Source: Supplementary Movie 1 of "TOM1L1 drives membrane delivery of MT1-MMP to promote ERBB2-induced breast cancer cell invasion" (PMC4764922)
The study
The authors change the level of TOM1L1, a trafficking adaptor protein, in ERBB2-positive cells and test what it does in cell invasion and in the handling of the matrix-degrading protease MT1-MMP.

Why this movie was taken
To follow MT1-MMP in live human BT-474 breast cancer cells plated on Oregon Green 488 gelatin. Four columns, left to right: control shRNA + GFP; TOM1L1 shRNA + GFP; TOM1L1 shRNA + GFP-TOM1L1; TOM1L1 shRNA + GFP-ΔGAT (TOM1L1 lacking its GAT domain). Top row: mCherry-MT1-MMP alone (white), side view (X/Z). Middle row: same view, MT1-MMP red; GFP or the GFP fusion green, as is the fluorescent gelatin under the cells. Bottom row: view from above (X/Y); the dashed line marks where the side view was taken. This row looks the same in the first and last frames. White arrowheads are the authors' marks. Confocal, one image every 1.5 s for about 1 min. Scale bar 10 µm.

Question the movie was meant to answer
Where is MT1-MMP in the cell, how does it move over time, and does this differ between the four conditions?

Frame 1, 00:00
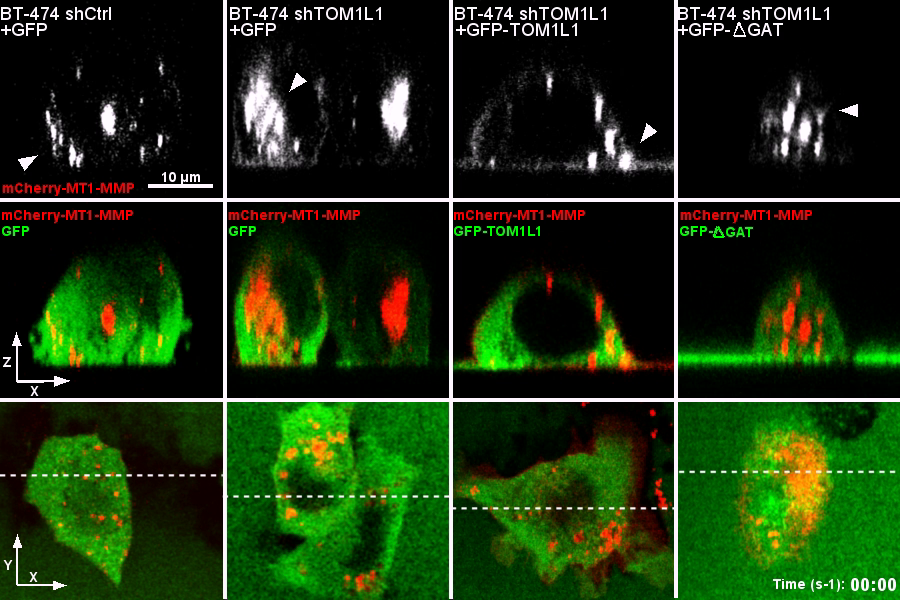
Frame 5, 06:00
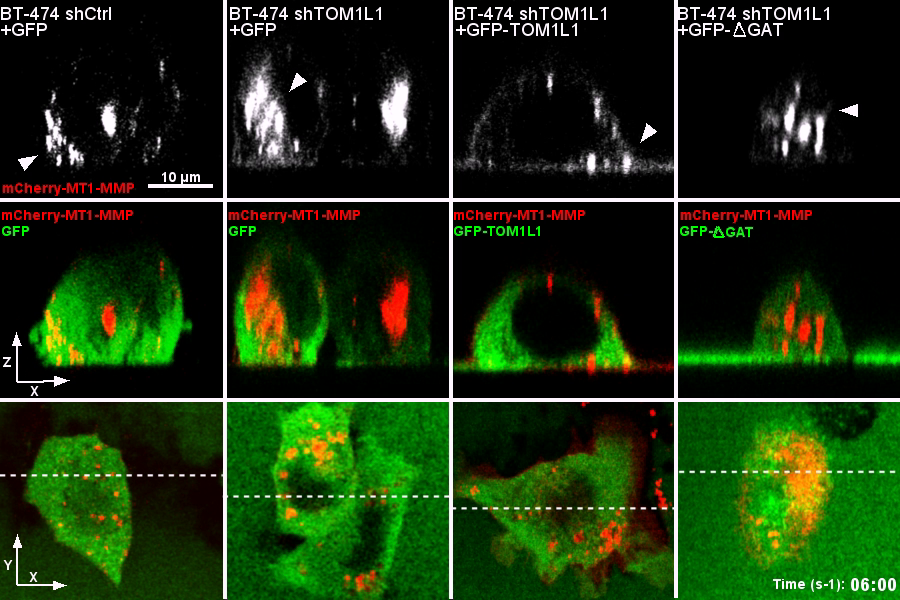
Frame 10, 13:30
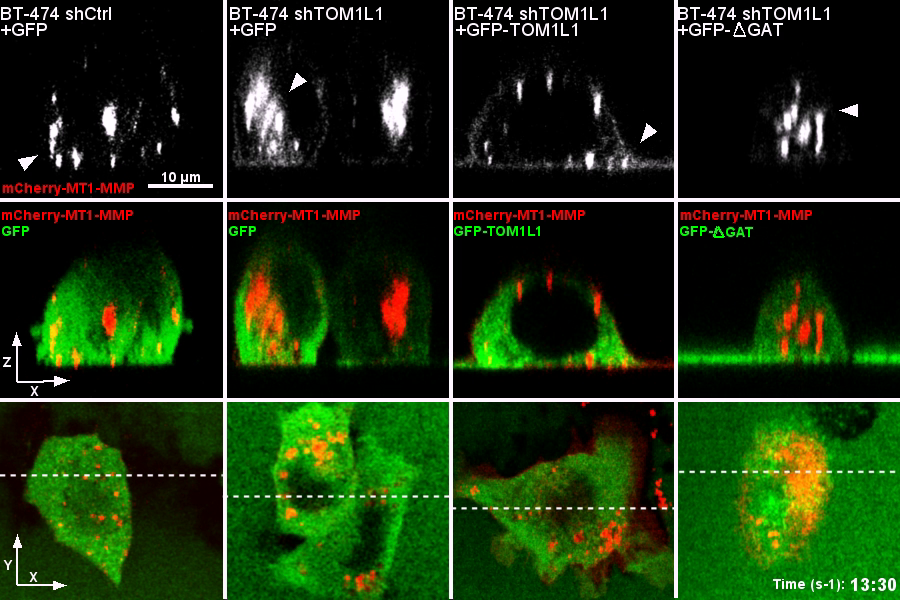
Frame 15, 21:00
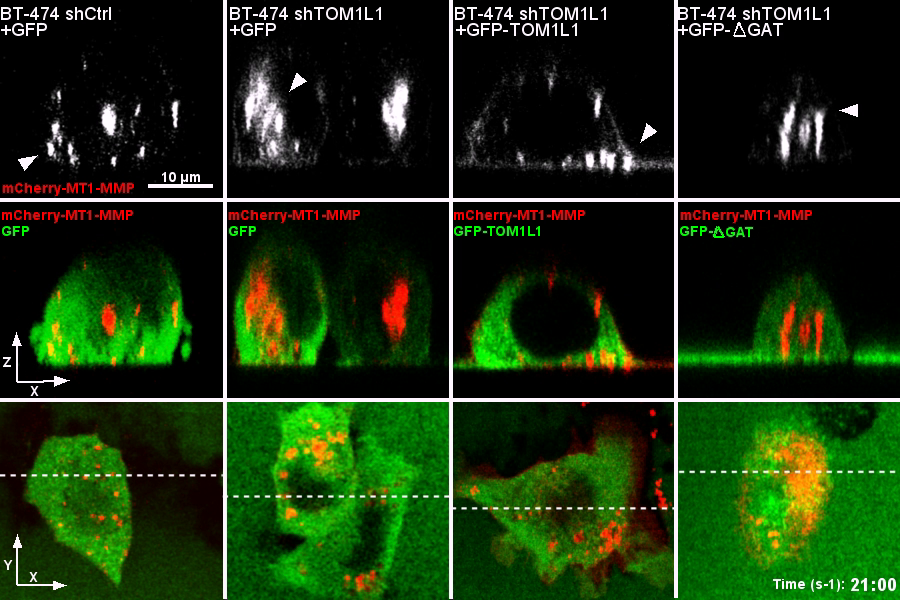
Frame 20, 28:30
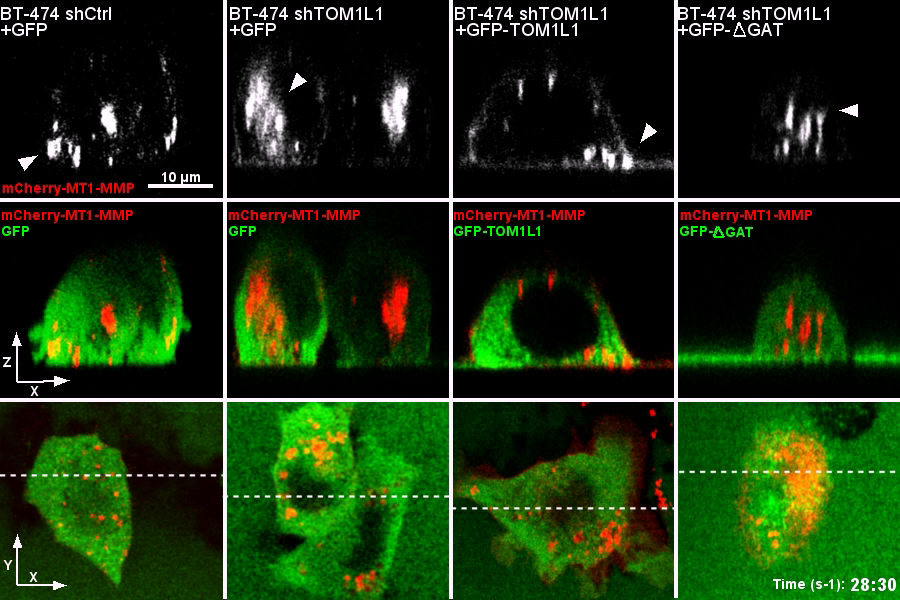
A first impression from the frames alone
The GFP-poor oval in the depleted cell may be a vacuole or internal lumen rather than the nucleus. Frames: this cell expresses GFP without a fusion partner, yet it has a large GFP-poor oval. MT1-MMP packs along one side, and a faint MT1-MMP contour runs along the other side, on or near the cell border. Established: GFP alone is small enough to enter nuclei and usually labels them at least as strongly as cytoplasm, so a GFP-poor nucleus is unexpected here. In the GFP-TOM1L1 cell, nuclear exclusion of the larger fusion is a simpler reading. Inference: the oval could be a large vacuole or intracytoplasmic lumen. TOM1L1 loss might then divert MT1-MMP toward an internal membrane instead of leaving it idle. The notes assumed a nucleus. Alternatives are a nuclear-excluded GFP construct, display thresholding, or a contour that is only the lateral plasma membrane.

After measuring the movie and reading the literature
Dark oval in TOM1L1-depleted cell: probably the nucleus
One brightly labelled cell lacking TOM1L1 has a large oval that free GFP barely enters, which is odd for a nucleus, but no DNA or membrane stain was used, and the indirect evidence leans towards a nucleus rather than a vacuole.

First, what is missing: no DNA, membrane or fluid-phase marker was used, and there is one brightly GFP-positive cell in this condition. The oval's identity therefore cannot be settled here, and nothing about TOM1L1 as its cause can be tested.

What is seen: in that cell (1 of 1) a tall oval, about 11 µm high and at least 5 µm wide, holds green at only 0.10-0.31 of the cytoplasm at the same height, unchanged over the movie. The panel is not clipped to black, so thresholding is not the cause. The view from above is a single still. There the oval is about 0.29 of cytoplasm, against 0.71 for the dim central oval of the control cell; gelatin light makes this comparison rough.

The reader's puzzle is fair. Free GFP fills nuclei in the authors' 3T3-neu cells, and EGFP is equally distributed between nucleus and cytoplasm in COS-7. A nucleus this dark would be unusual, and this counts against my reading.

A nucleus still fits the rest better. The size is right. The dim neighbour has a dark oval beside its own MT1-MMP cluster, although its weak green may be autofluorescence. The oval's flanks hold about 30 grey levels where a simple blur model of an empty oval predicts 0-1; that model is two-dimensional and ignores PSF tails. No other clear nucleus is visible, though a bright area cut by the frame in the view from above cannot be excluded.

The idea that MT1-MMP is diverted onto this internal membrane is poorly supported. At y=124-140 the right-hand contour matches the outer cell surface within one pixel; higher up is a patch inside the thin rim. A faint inner line (5-8 levels against 25-32 outside) does follow the oval at its lower right. It could be a membrane lining, the nuclear envelope or ER.

The paper prints this cell in Fig. 5a without naming the oval, and keyword searches of text and supplement found no vacuole, lumen or nuclear stain for this experiment. One of three sh-TOM1L1 cells in Fig. 4b has an unmarked void near its top, which keeps the lumen reading alive. My searches found no paper linking TOM1L1 loss to lumina.

Commitment: nucleus with little GFP, about 70%; vacuole or lumen of any cause, about 22%; artefact, about 5%. Hoechst with a membrane dye in this condition, plus counts of ovals in control and depleted cells, would settle it.

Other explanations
Vacuole or intracytoplasmic lumen of any cause, about 22%. FOR: the low GFP ratio; an unmarked void about 5 x 3 µm near the top of 1 of the 3 sh-TOM1L1 cells in Fig. 4b; an actin-rimmed oval in the sh-TOM1L1 cell of Fig. 4a that could be perinuclear or luminal; a brighter, vesicle-poor area at the top of the X/Y still (204 vs 166) that could be a GFP-filled nucleus, though it is cut by the frame and spans the whole cell width. AGAINST: residual green, near-absent MT1-MMP on the inner face.
MT1-MMP diverted to this internal membrane because of TOM1L1 loss (a subset of the above), about 3%: the inner line is under a third of the outer one, found only at the lower right, and could be nuclear envelope or ER. A causal claim also needs counts of ovals in control and depleted cells; not available (one cell per condition). The TOM1L1-rescued cell has a larger dark oval, but nuclear exclusion of the fusion can explain that one.
Imaging artefact (shadow, depth attenuation, gelatin light), about 5%: green does fall with height, and the dark line inside the oval (x=71-75) stands above a vesicle. But cytoplasm at the same height is 3-10 times brighter.
Display threshold: rejected.

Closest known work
Nearest opened: PMC4764922 (source): same cell in Fig. 5a; reports retained MT1-MMP. Left as new: only that this cell's oval is GFP-poor, with its identity open.
PMC2843706 (opened): EGFP equally distributed between nucleoplasm and cytoplasm in COS-7. Same kind of probe, different cells; contrasts with 0.10-0.31 here.
PMC2034136 (opened): BT-474 xenografts; no match for lumen, lumina, vacuole.
PMC11904214 (not opened): lumen formation in MCF-7 with PMCA4b; different cells and gene.
PMC12867411 (not opened): cell-line-specific limits on passive nuclear entry of 0.5-20 kDa cargo; related, no TOM1L1.
PMC4728208 (not opened): endothelial tube formation with MT1-MMP; different system.
No paper found linking TOM1L1 loss to vacuoles or lumina.

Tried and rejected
Display thresholding as cause. Luminal MT1-MMP lining: the right-hand contour resolves into outer face, rim patch and a very faint inner line. Nucleolus reading of the dark line: dropped, possible vesicle shadow. X/Y texture as a test for a second nucleus: inconclusive. X/Y size not used: magnification appears different and has no scale bar. Other movies lack free GFP.

